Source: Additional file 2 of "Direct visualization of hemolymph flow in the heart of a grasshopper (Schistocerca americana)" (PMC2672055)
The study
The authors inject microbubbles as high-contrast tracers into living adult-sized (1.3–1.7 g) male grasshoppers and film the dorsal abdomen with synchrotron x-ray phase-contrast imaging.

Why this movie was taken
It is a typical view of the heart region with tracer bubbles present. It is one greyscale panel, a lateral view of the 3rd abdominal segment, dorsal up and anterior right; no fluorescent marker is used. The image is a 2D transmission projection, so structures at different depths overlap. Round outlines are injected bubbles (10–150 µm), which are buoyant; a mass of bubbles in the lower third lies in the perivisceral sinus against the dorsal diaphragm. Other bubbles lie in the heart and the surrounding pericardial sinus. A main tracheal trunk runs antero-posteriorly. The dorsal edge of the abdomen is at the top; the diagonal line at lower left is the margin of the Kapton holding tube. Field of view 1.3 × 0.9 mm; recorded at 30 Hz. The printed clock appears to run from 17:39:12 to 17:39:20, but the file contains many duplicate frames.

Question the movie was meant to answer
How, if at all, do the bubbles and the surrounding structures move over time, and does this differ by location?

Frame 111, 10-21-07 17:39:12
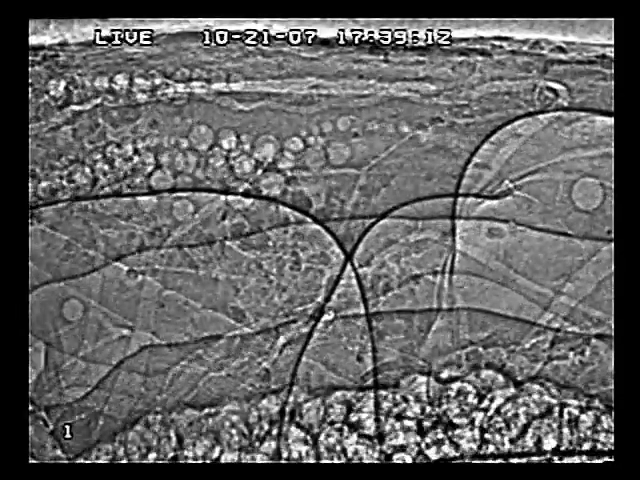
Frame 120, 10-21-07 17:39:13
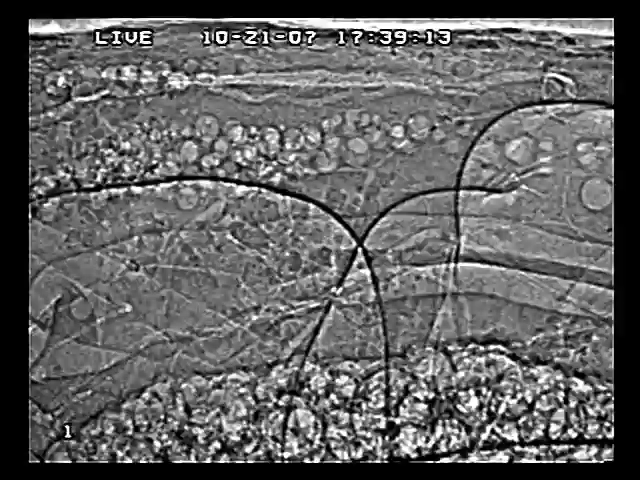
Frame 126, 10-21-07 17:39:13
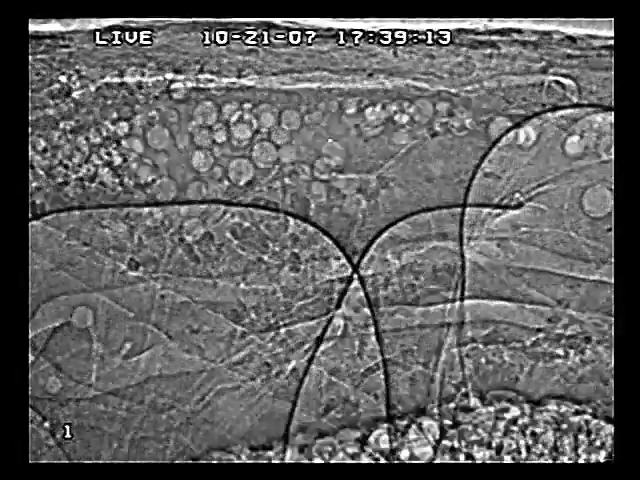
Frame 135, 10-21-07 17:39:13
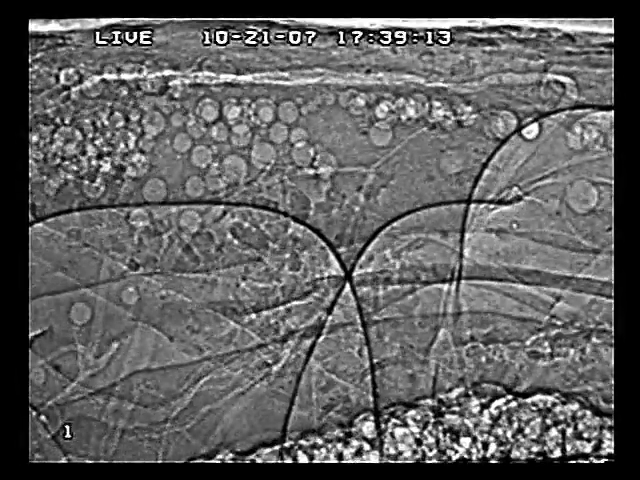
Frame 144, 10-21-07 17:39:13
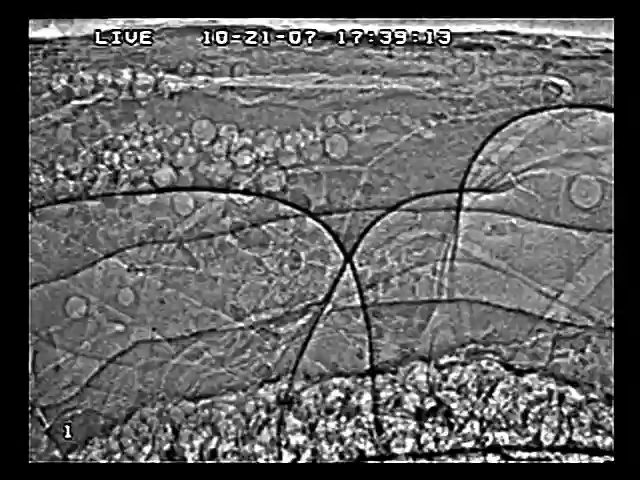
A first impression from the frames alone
The trunk switches between an expanded and a flattened state on a slower schedule than the heartbeat. Seen: sampled views fall into two configurations. In one, an upper wall runs high across the anterior field (144, 151, 231, 366, 553, 593, 633, 673). In the other, that wall is missing anteriorly and a heavy edge with a bright lower border lies more ventrally (120, 126, 135, 312, 392, 432, 472, 513). Perivisceral phase does not predict the state: the flattened form appears with the mass high (392, 513) and low (472), and the expanded form with it high (633) and low (553, 673). Each form appears to span about four beats late in the first pass, although an early flattening lasted under a second. This weakens my summary's claim that the trunk simply shares the 1.1 s rhythm. Known: insects, including grasshoppers, can rhythmically compress tracheae. Inference: a separate tracheal or ventilatory state may be superimposed on the cardiac and visceral pump. The samples are about 1.3 s apart, so aliasing is possible.

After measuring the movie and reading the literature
Grasshopper airway flattens out of step with heartbeat
In one grasshopper filmed for 19 seconds, a large air tube beside the heart flattened and refilled about every 1.25 seconds, near the heart-region pulsation rate but not in step with it, as the source paper already reports and plots for a neighbouring segment.

What cannot be tested comes first: this is one animal and one 19-second recording, with no record of gas exchange, spiracles or pressure. The cause of the airway movement is therefore open.

A main air tube runs beside the heart in the grasshopper abdomen. The first reader, working from stills, saw it either open or flattened, and proposed that it changes on a schedule several heartbeats long, unrelated to the beat. The two forms are there, and so is the lack of a fixed relation to the beat. The slow schedule is not.

The file holds the same recording twice, the second time its first part at one-third speed. A line through the tube in every decoded frame shows quick, regular flattening. There are 16 flattenings in 19 s, and all 15 intervals lie between 1.0 and 1.4 s. The rhythm peaks near 0.8 Hz, with almost no slower power. The reader's later stills were 1.33 s apart, just over one cycle, so successive stills caught nearly the same point and made each state look long-lived. That is inferred, but the scored state matches 15 of 16 of the reader's labels, and the exception is a transition.

The heart-region pulsation was followed through the top edge of the bubble mass, after two poorer trackers were discarded. It peaks 18 times, every 1.07 s on average, against 16 flattenings. Flattening begins at no preferred point in the beat (R = 0.14, n = 15, p = 0.75), and reopening also shows none. In the replay, five of five onsets come progressively later in the beat, from phase 0.06 to 0.77. Against a simple picture of two free rhythms, the slip over the full recording is uneven and lingers for several cycles. All tests for interaction were null, but the record is too short to exclude a weak one.

The image is a projection, and the upper wall partly fades as a lower edge strengthens, so the exact shape of the collapse is less certain than its timing. The five other movies opened are too short to test the phase relation.

The source paper already says this: trunk compressions were not synchronised with pericardial compressions, although their rates were similar at 0.8-1.0 Hz. Its Figure 3 plots both for 30 s in the next segment. Rhythmic tracheal collapse lasting about a second was shown earlier in a beetle by the same method. The result is a published finding; the proposed slow timing is an aliasing error.

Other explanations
1. A slow state lasting several beats (reader's schedule). For: runs of one state in stills. Against: 15 of 15 intervals 1.0-1.4 s; spectrum. About 0.01.
2. Passive compression by the heartbeat at a fixed phase. For: similar rates. Against: onset R = 0.14, 16 against 18 cycles, ordered slip. About 0.02.
3. Overlapping structures mistaken for one tube. For: 2D projection, and the high wall line partly fades as a lower edge strengthens, so one continuous edge is not traced throughout. Against: alternation is regular, neighbouring structures stay in place, and the authors digitised dorsal and ventral edges of such a tube. About 0.04. The timing result would stand either way.
4. Weakly coupled rather than independent rhythms (a refinement of the main explanation). For: uneven slip. Against: all coupling tests null, lowest p = 0.24, at low power. About 0.15 within the main explanation.

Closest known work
PMC2672055 (opened; the source): same phenomenon, method and rates; plotted for the 4th segment, this movie is the 3rd. Left as new: only the per-cycle timing for this clip.
PMC1831761 (opened at passages): rhythmic tracheal collapse in a live carabid beetle, 1.0 s for collapse and reinflation, same x-ray method; no heart timing in the passages read.
PMC5007674 (abstract only): air sac and tracheal trunk volume changes in respiring bell crickets.
PMC3061581 (abstract only): MRI of air sac compression and circulation in Manduca pupae.
PMC2944847 (abstract only): abdominal contractions and haemolymph flow in mosquitoes.

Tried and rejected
Two earlier bubble-mass trackers jumped between bubbles; their mass numbers are discarded and replaced by a path tracker checked by overlay. The arch detector has 1 px steps and misses one beat that the mass shows (near 3.6 s). An apparent excess of arch peaks in the flat state (13 of 18; 12 of 17 in a check with other smoothing) was not significant (p = 0.24). Kymographs of S1 and S3-S6 were too short for phase statistics. Brightness switching near x=580, y=175-210 is a bubble crossing the sampled column; not pursued.

